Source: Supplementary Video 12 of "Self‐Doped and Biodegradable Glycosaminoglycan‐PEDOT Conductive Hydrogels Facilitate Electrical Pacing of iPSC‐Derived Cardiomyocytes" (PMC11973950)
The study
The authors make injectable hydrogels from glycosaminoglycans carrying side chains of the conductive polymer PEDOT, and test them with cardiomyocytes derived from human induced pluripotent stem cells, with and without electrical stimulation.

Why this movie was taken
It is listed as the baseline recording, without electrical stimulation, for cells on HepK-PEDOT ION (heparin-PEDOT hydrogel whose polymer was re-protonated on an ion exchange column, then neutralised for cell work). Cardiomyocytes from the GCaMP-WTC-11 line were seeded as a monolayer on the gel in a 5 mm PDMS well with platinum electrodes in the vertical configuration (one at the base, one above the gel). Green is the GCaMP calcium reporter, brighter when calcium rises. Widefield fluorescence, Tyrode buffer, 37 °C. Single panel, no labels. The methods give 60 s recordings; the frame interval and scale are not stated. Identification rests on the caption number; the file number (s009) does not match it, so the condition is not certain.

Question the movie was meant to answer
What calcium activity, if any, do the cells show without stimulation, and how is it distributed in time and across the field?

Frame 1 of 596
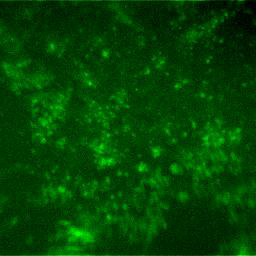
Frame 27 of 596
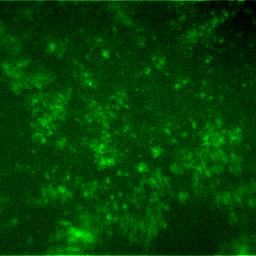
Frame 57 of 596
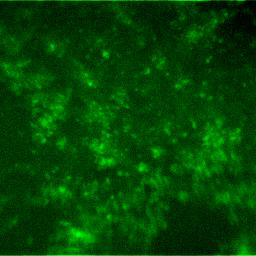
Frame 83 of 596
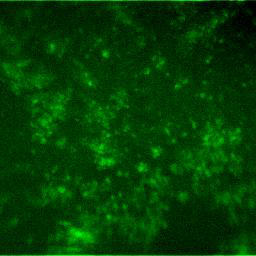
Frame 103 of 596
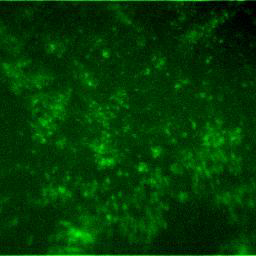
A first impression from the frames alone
One cell changes between being captured, lagging, missing beats and firing alone. Seen: this body is bright at frame 1 before the sheet peaks, lights late near 38 to 46 and 221 to 231, stays dark through the beats near 140, 166 and 192, fires alone at about 402 to 410 and starts ahead of the sheet at 544. Its close neighbours flash on every beat. Established knowledge: a weakly coupled automatic cell can show intermittent entrainment, and a focus protected from its surroundings behaves as in parasystole. Inference: this may be a single-cell version, with an entry barrier that sometimes fails. Spontaneous store release is an alternative.

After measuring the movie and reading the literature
One heart cell follows its sheet only sometimes
In one movie, one round cell in a beating sheet of stem-cell-derived heart cells flashed just after 10 of 21 beats of the sheet, gave no flash of its own at 7, and was late, early or already lit at the other 4; why it switches is unknown.

The tests first. The proposed mechanism needed a two-oscillator model to predict the misses. It did not: a clock with a capture threshold and a fixed shift after failed beats did no better than on shuffled sequences (p=0.90) and 0.45 on held-out beats. Tests of coupling, voltage and cell type cannot be run on this file.

What is seen is secure, for one body in one movie. A round body about 10 pixels wide lies left of the bright right-hand cluster. The sheet beats about every 2.6 s. After ring light is removed with a factor fitted on silent beats, the body gives its own event 0.09-0.19 s after 10 of 21 beats, nothing at 7, and behaves otherwise at 4: two late responses (0.8 and 0.5 s), one beat just after a lone event, and one beat that it leads by 0.3 s. The difference is far above noise with any ring, and the footprint is a single round spot. Ten of 14 events sit in a window where chance gives under one. Three round neighbours show no independent events; whether they flash with the sheet or only carry its light cannot be told from this subtraction.

The interpretation is partly supported. Intermittent capture is shown as a pattern. A classic protected pacemaker is contradicted by captures and by silences of 11 and 13 s. Weak coupling with drifting excitability is what I would back, at about 55%, as inference. Mechanical triggering is not excluded: local displacement did not separate followed from silent beats (p=0.17). Cycle length and neighbouring amplitude did not separate them either.

Recent firing went with capture, 10 of 12 against 0 of 6, but one beat probably belongs among the recent failures (10 of 13), and counting one late response weakens it to p=0.04. It was found after looking, in one cell.

Movie 11 shows the same field at 1 Hz. The same body has its own signal at 2 of 59 beats; injected events were detected 59 of 59 times. Rate-dependent failure fits, but recording order and run-down are confounded. One other body, in Movie 10, drifts free of its sheet. The full switching pattern was in none of the 4 other fields, one of which was untestable.

The paper plots only bulk measures in Figure 4 and says unsynchronised clusters were absent from conductive gels; single bodies qualify this without refuting it. Intermittent entrainment is known for grafted micro-tissues, so this is a single-cell case of a known kind.

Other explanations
(1) Bleed-through, motion or focus: <3% for the main pattern; silent beats at noise level, stable across ring sizes. (2) Parasystole with constant entry block and steady clock: <5%; captured on 10 of 21 beats and silent for 109 and 131 frames, where an unreset 24-38-frame clock would fire 2-4 and 3-5 times. A simple modulated clock also failed; richer versions are untested, about 7%. (3) Store release alone: about 5%; does not give 10 of 14 events at a fixed lag, but may give the lone ones. (4) Mechanical triggering by contraction: about 18%. Local displacement was 0.35-0.53 px at followed beats and 0.36-0.47 px at silent beats (p=0.17), so it does not predict capture, but ranges overlap, the window includes the cell and n is small: not excluded. (5) Damaged or non-myocyte excitable cell: about 7%; no marker. (6) The cell drives the sheet at 547: not supported by 1 event; activation map r=0.87 against about 0.92 for most beats, the joint lowest with beat 3, which the cell also led, so a small change is not excluded.

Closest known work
Nearest, PMC12477673 (passages opened): hiPSC-cardiomyocyte micro-tissues implanted in rabbit heart show intermittent entrainment, delay about 89-100 ms, ratios 2:1 to 4:1, regular independent beating when unentrained; attributed to field effects. Same: on-off capture at about 0.1 s. Differs: about 50,000-cell graft in another tissue. Left as new: a beat-by-beat record of this in one cell within its own sheet, with long silences instead of drift, and the same cell in a 1 Hz movie. PMC12900431 (passages opened): phase resetting and entrainment of hiPSC-cardiomyocyte spheroids, modulated parasystole. PMC12740972 (passages opened): cell pairs; delay then block as junctional resistance rises. PMC4370601 (passages opened): toxicant reduces connectivity, asynchronous beating cited. PMC8313529 (listing only): mechanical communication between cardiomyocyte aggregates.

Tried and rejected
Two-oscillator clock: negative, p=0.90, held-out 0.45. Fixed free-running clock: contradicted by the silences; best fixed period 12.1 frames had vector strength 0.78, about half the sheet cycle, as expected of locked events, so not taken as a clock. Sheet cycle length: captured 24.0-27.4, missed mostly 24.7-27.2 frames, overlapping. Ring amplitude: captured 24-28.5, missed 23-28, overlapping. Local displacement: p=0.17. Wenckebach lengthening before a miss: lags 1.86, 1.28, 1.03 then miss; 0.90, 1.38 then miss, so no consistent lengthening in 2 series. The a check onset table misassigns beats because windows overlap; a check was used. (169,141) gives 1 large and 1 smaller event in main and 1 large in s001; (18,65) in main, (18,72) and (159,66) in s001 give small graded responses: not claimed. Voltage, connexin staining, focal stack and contraction blocker cannot be run on this file.

